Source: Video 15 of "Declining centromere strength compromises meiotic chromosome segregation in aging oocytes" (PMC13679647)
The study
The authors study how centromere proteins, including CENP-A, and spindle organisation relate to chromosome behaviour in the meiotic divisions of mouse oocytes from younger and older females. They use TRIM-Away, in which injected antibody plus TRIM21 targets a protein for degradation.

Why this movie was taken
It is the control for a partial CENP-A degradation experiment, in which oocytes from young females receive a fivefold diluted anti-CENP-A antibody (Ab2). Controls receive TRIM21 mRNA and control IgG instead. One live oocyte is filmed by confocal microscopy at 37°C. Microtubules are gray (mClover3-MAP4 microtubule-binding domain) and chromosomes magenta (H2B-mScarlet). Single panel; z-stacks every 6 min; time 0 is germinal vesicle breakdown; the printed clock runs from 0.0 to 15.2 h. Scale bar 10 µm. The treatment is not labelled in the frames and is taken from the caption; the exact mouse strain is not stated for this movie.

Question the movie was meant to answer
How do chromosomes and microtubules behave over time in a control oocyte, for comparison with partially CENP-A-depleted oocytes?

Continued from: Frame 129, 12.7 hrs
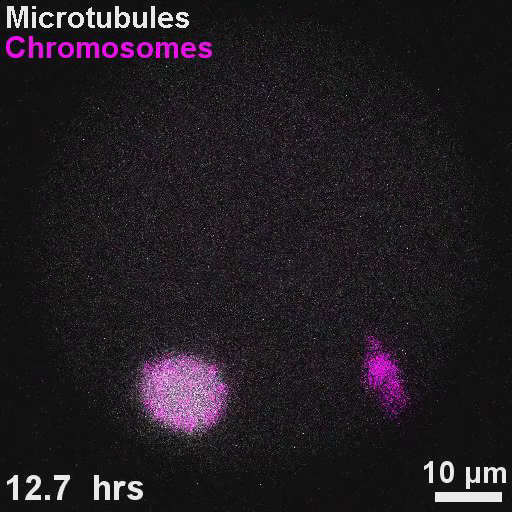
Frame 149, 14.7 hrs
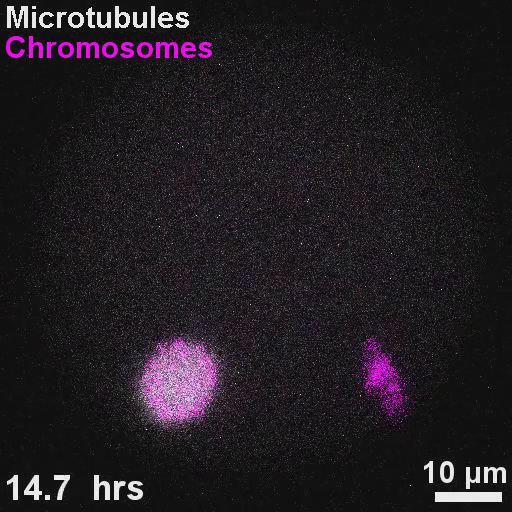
The oocyte is holding steady, as expected of metaphase II arrest, with its dyads kept around a maintained microtubule array and no sign of sister separation over two hours. In other mouse oocytes, EMI2, supported by the MOS–MAPK pathway, restrains APC/C, so cyclin B and securin persist and centromeric cohesin is preserved until fertilisation. The same state probably applies here, though neither APC/C nor CDK1 activity is reported.

The retained set remains MAP4-rich. Its H2B outline narrows slightly in one direction by 14.7 h, from about 13 to 11–12 µm, while a MAP4 fringe extends past the chromatin on one flank. A small tilt of a metaphase II spindle seen nearly end-on would expose part of one half-spindle this way, which mildly favours that view over a non-bipolar ball but does not settle it.

The other set stays compact and without detectable microtubules, about 30 µm away, consistent with its assignment to the polar body.

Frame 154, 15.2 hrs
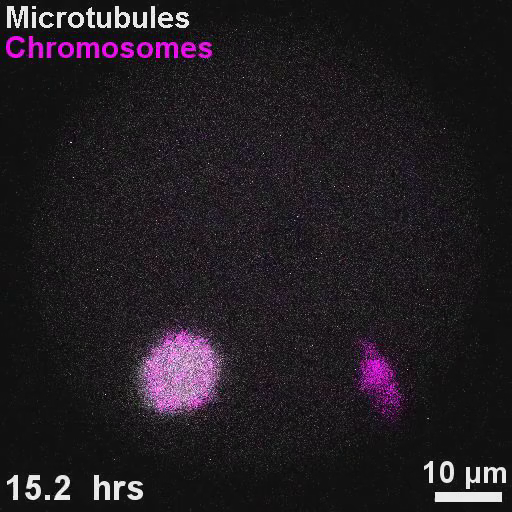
The oocyte ends the recording still holding its chromosomes, with no sign of anaphase II in the last half hour, consistent with continued metaphase II arrest. The retained dyads keep their slightly oval outline, about 11 by 12–13 µm, and strong MAP4 signal persists through them. The other set remains compact and without detectable microtubules, still about 30 µm away.

The MAP4 fringe seen on one flank at 14.7 h persists there at 15.2 h, and the dyads stay narrower in roughly the direction in which it extends. That pairing fits a metaphase II spindle held nearly end-on but slightly tipped, exposing part of one half-spindle. The chromatin covers a filled disc close in width to the 13–14 µm metaphase II plates seen from the side in two other control oocytes, which fits the same view. Bipolarity and plate alignment remain unproven.

As a baseline, this control shows bivalent congression, anaphase I at about 8.6 h with no clear lagging chromosome, and a retained microtubule array for more than five hours afterward. It is one oocyte, and neither CENP-A nor the membrane is labelled, so it cannot confirm that CENP-A was spared or that abscission finished.

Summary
A mouse oocyte divides without centrosomes. Acentriolar organising centres, aided by chromatin Ran-GTP, nucleate the spindle, and kinetochores built on CENP-A link it to the chromosomes. These mechanisms come from other work; the movie shows their likely outcome. At germinal vesicle breakdown (0.0 h), faint chromatin lay in a nucleus-sized region. Two microtubule foci appeared by 0.9 h, a microtubule ball surrounded the chromatin by 1.6–2.4 h, and the array elongated by 3.0 h. Bivalents gathered into an equatorial belt between 3.3 and 5.0 h as the spindle shortened from about 31 to 26 µm. The belt appeared as a ring at 5.5 h, probably through spindle tilt. The spindle moved toward the cortex, turned, and held a compact plate by 8.3 h. Homologues separated by 8.6 h and continued apart until 8.9 h as microtubules concentrated between them. The spindle sped up after anaphase onset and pushed its leading set into a bulge from about 8.9 h. The midzone bundle bent, then narrowed and parted by 9.8 h, as expected of cytokinesis. The inner set kept its microtubules to 15.2 h, consistent with metaphase II arrest. The outer set, probably in the polar body, lost its MAP4 signal abruptly by 11.2 h.

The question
The movie answers the question clearly for the main course of meiosis I in this oocyte, and partly for meiosis II. The oocyte collects its bivalents on a bipolar spindle, aligns them (5.0–8.5 h) and separates homologues rapidly into two sets, with no clear laggard (8.6–8.9 h). The 8.7 h frame shows this best. The midzone is interrupted at 9.8 h, and no sister separation is evident by 15.2 h. Meiosis II bipolarity and alignment remain unresolved because the retained array looks round, and abscission is unproven without a membrane label. This single oocyte gives a baseline, but the effect of CENP-A loss needs the depleted oocytes and replicates.

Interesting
The polar body's MAP4 signal first spreads into an even, sharp-edged disc about 20–24 µm across (10.9–11.1 h), then vanishes within one 6 min interval. Its microtubules probably depolymerised before its membrane failed. I am confident of the sequence, and fairly confident of rupture, because depolymerisation alone would leave the reporter inside. Two other controls of this study keep polar body microtubules for hours, so this is not general. A membrane marker and a second cytoplasmic reporter would test it.

The late anaphase spindle folds into an L by 9.3–9.5 h as its end sits in the bulge, then straightens as its midzone parts by 9.8 h. Two other controls fold similarly. One-sided furrow ingression or confinement by the zona could bend it. I am moderately sure, since rotation in depth could exaggerate the angle. Three-dimensional imaging with myosin and membrane markers, with and without the zona, would separate these.

The retained array stays round for about five hours, suggesting a spindle held end-on or slow bipolarisation. I favour the end-on view: its filled chromatin disc nearly matches the plate width of other controls, and a microtubule fringe emerges on one flank late on. The original z-stacks, viewed from the side, with pole and kinetochore markers, should settle it.

